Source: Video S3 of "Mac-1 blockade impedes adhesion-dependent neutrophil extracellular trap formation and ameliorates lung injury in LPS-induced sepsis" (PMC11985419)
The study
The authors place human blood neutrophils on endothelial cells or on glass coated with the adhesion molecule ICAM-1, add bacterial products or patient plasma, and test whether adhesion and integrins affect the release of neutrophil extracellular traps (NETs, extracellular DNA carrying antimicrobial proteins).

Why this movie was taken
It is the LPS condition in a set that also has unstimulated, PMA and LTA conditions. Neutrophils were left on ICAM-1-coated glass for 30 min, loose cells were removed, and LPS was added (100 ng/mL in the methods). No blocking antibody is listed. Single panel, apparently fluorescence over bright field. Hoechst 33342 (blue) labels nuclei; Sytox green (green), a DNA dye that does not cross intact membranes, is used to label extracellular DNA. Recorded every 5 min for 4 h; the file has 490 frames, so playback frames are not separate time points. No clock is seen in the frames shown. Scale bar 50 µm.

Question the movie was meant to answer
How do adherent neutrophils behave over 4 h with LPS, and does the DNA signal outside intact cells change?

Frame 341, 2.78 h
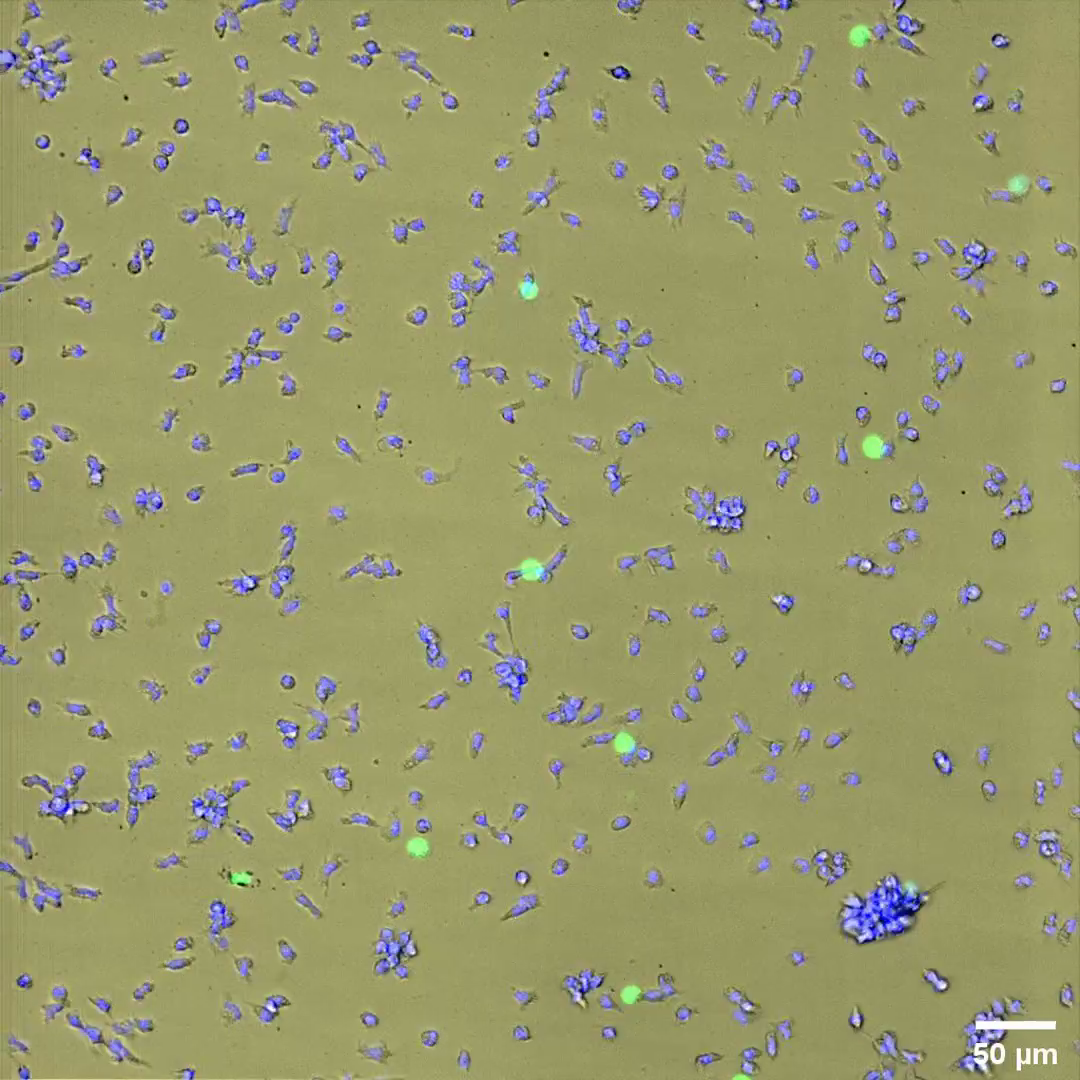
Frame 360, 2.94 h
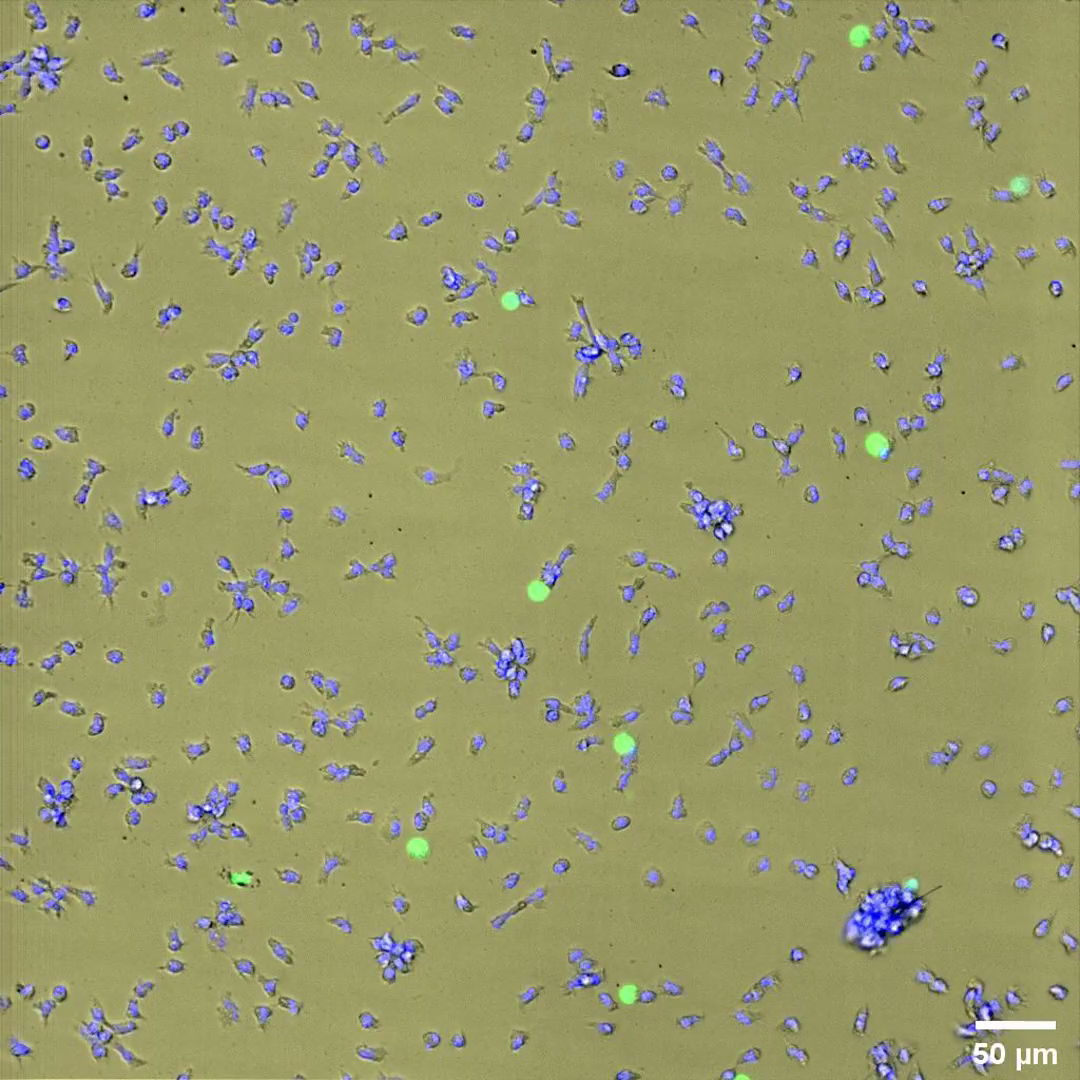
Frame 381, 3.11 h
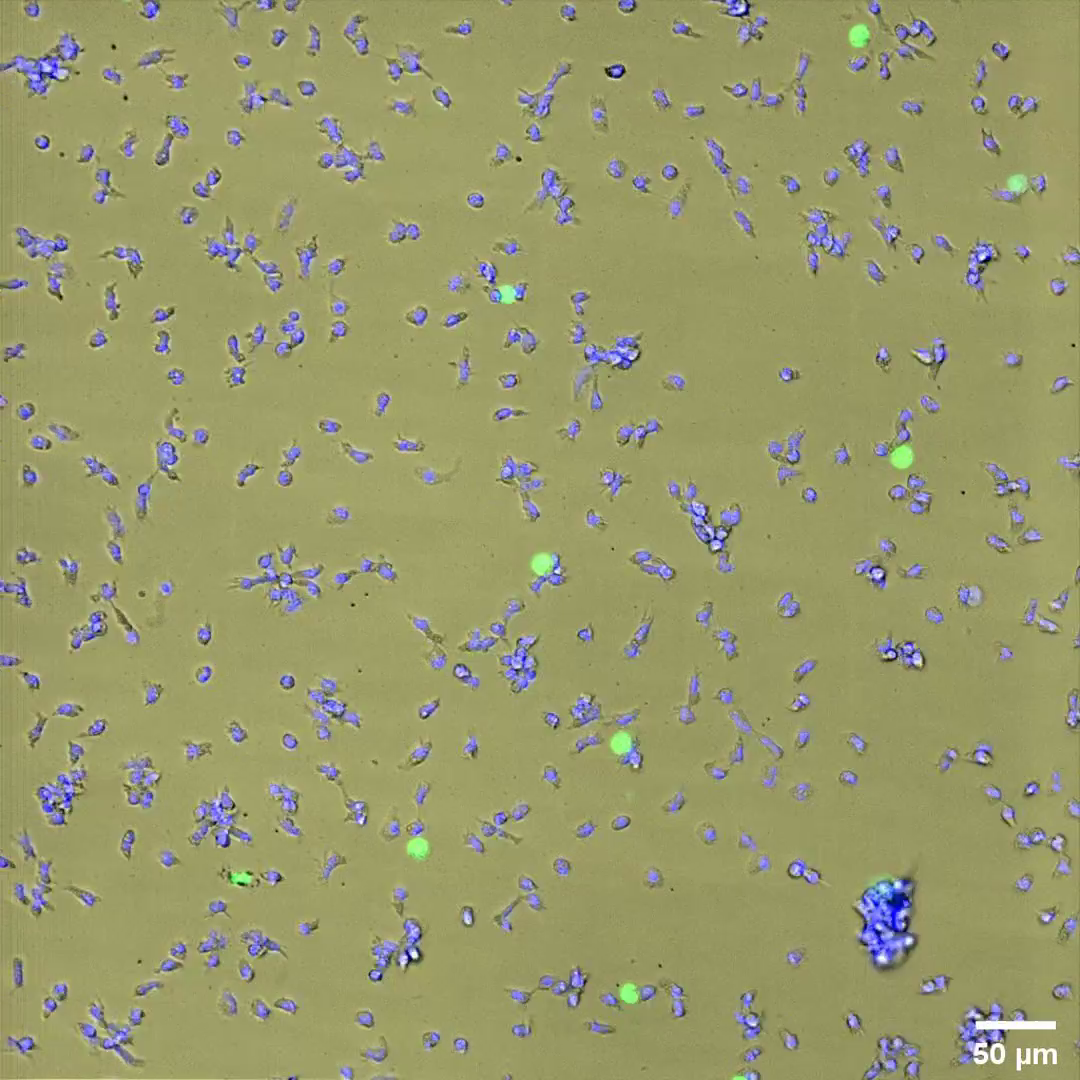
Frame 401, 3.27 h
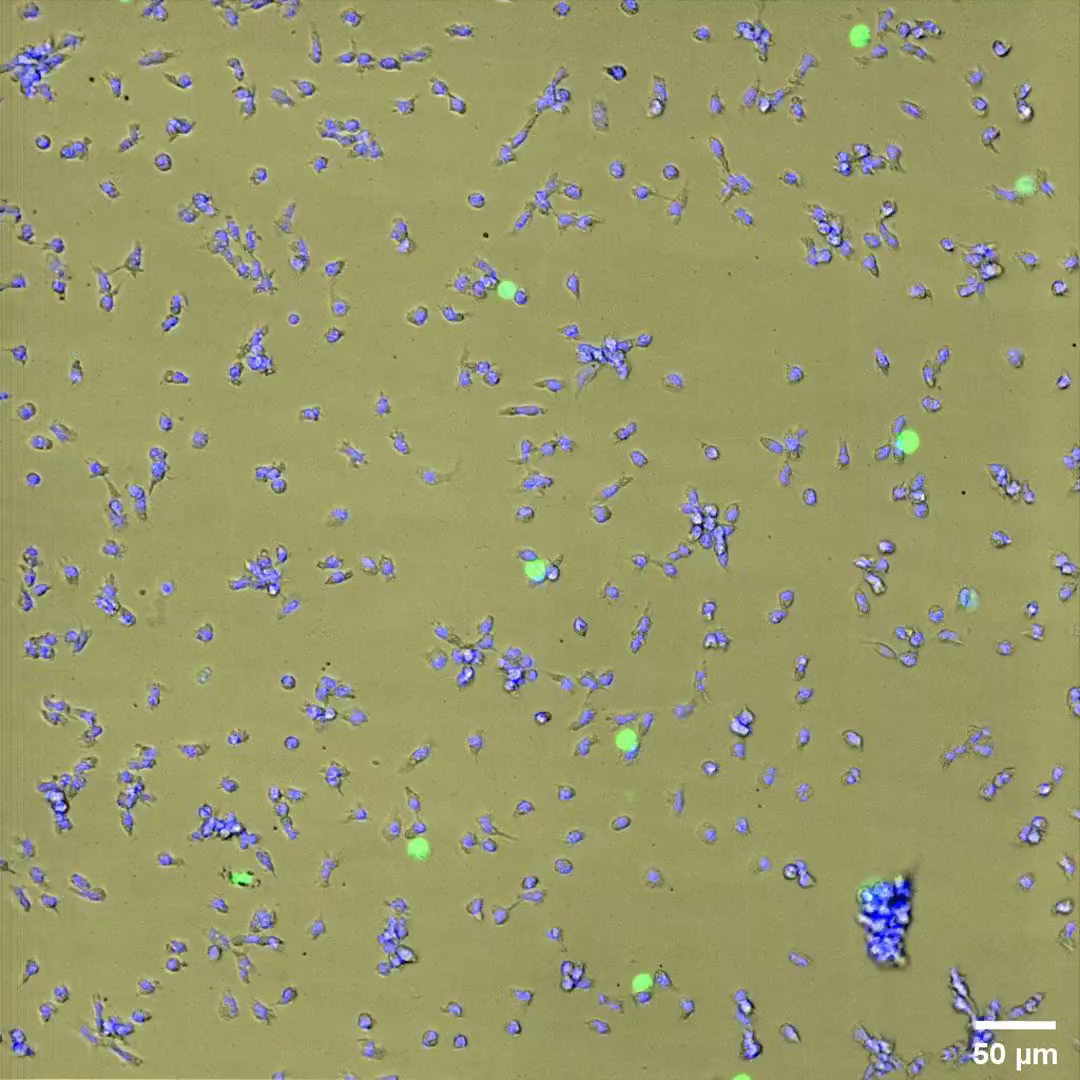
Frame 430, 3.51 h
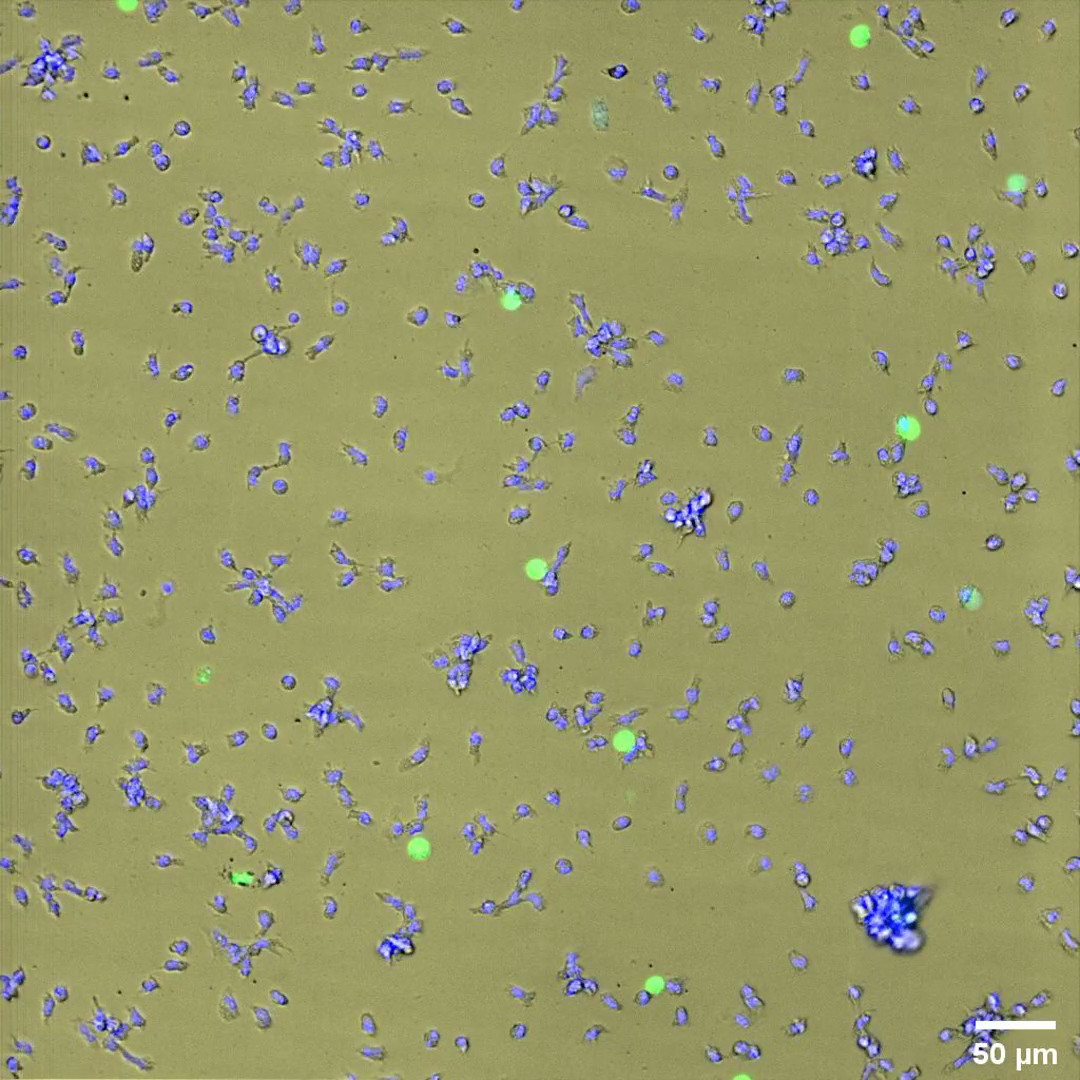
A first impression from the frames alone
The dead member travels around the aggregate in one direction, as if the living cells circulate or turn persistently. In the sampled frames the Sytox-positive body sits at the upper-right rim (2.78-2.97 h), then the top (3.11-3.20 h), the upper left (3.27-3.43 h), among the nuclei (3.51 h), the left rim (3.54-3.77 h), the lower left (3.84-3.89 h) and the bottom (4.00 h). That is roughly 200 degrees, counterclockwise, in about 1.2 h. The thin process did not make the same turn, since it still points to the upper right at 3.51 h, so a rigid rotation of everything is unlikely. Inference: contractile neutrophils flow around the clump and carry an inert passenger, or the outer layer slips around an anchored core. The earlier notes read these as separate shuffles, and a persistent direction was not recognised. A second dying cell, or chance, could produce the same sequence from one tracer.

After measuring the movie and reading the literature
A wobbling cell clump carries a dying cell
In one clump of neutrophils a dying cell ends up about 214 degrees further round counterclockwise after 1.2 h, but the clump itself turns the same way for part of that time and the dying cell crosses the middle once, so the single track does not show that cells circulate.

The first reader saw a Sytox-positive (dying) cell move counterclockwise around a large neutrophil clump and proposed that living cells circulate around a core, since a thin process on the clump did not make the same turn.

What cannot be settled: this is one tracer in one clump. Across 49 images in each of five other movies no clump is comparable (0 of 5; largest blob 1,766 px against 4,489), so repetition is untestable.

The displacement is real. One dominant spot is present in 15 of 15 images, and its angle goes from 40 to 254 degrees in 1.17 h. Isolated Sytox bodies hardly move, so it is not drift.

A steady trip around the rim is not shown. At 3.50 h the spot lies near the centre, slightly to the other side, and is back 5 min later. A sign-flip test gives p=0.006 without that image and 0.28 with it.

The thin process is half as the reader said. It turned counterclockwise by about 35 degrees between 2.8 and 3.3 h, then pointed to about 40 degrees again at 3.50 h. Over the same interval the spot moved 78 degrees, the dark core 57 and the outline axis 58. Over the longer record the process swings both ways, with no significant trend (p=0.21).

The clump turns, at least in part. Needle and core step together (29 steps, r=0.65, p<0.001), as do core and long axis between 2.8 and 3.4 h (7 steps, p=0.003). The evidence that the spot follows is weaker: p=0.07 early, no correlation late. The angle between spot and core is steady in the first six images, then grows unevenly by about 100 degrees, so cells also rearranged. Registration gives +114 degrees for the outer ring (p=0.06) and +51 for the core (p=0.69), with shallow peaks. This leans toward slip but does not establish it, and the core is not anchored, since it too moves from 4 to 110 degrees.

I favour a loosely attached clump that wobbles and partly turns while its cells reshuffle, carrying a dying member (about 60%). Chance shuffling (22%) and layered circulation (15%) remain open. Two other Sytox bodies near live cells moved 9.6 and 11.3 px per step, against 12.9 here. The cause of turning, and whether the needle is a fibre, are untested.

The paper passages returned, Figures 2, 3, 5 and 6 and the supplement text do not treat clump motion. Persistent rotation of free clusters is known for epithelial cells (PMC9943890); only the cell type is left as new, in a single clump. Low interest.

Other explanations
1. Independent shuffles that happen to run one way, with clump turning playing little part: about 22%. For: p=0.28 with t42; late steps uncorrelated with the core; needle net change small by t42. Against: early co-turning of core, axis and spot.
2. Persistent circulation of live cells, or an outer layer slipping on an anchored core: about 15%. For: 11 of 13 steps positive; outer ring +114 (p=0.06) against core +51 degrees; needle turned less than the spot and came back. Against: core itself turns 4 to 110 degrees, so it is not anchored; spot crosses the centre at t42; relative steps p=0.19; ring p misses 0.05.
3. A second dying cell replacing the first: about 3%. For: spot dim and diffuse t38-43, sharp and bright from t44; the t41-43 jump. Against: one dominant spot in 15 of 15 images; signal rises from about 5,000 to 30,000, with dips at t42, t44 and t46.
4. Stage drift: excluded; isolated bodies move under 0.6 px per step.

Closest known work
PMC9943890 (opened), nearest: free T84 epithelial clusters rotate persistently, most coherently when small and round, either direction equally likely. Same: turning of a cell cluster on an unpatterned surface. Differs: many epithelial clusters, persistent direction; here one neutrophil clump with reversals. What is left as new is only the cell type, in one clump.
PMC10777075 (opened): confocal imaging of dense neutrophil swarm clusters, Sytox-positive members counted. No cluster rotation in the passages read.
PMC8298094 (opened): zebrafish swarms around a pioneer cell that releases chromatin. No rotation in the passages read.
PMC10980821 (abstract only): NET release rises with neutrophil density; not about motion.

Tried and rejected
My first version said needle, core, axis and spot all turned 60-70 degrees together; enlarged crops show about 35 degrees for the needle, then a return, so this was withdrawn. Automatic needle angles had false hits (t2, t3, t12, t24, t36, t38, t40 onward; t2 and others removed by eye). Long axis is uninformative when the clump is round. Registration peaks are shallow and channels differ (123 against 57 degrees). Segmentation failed at t13 in a check. The statistical tests are many and uncorrected.

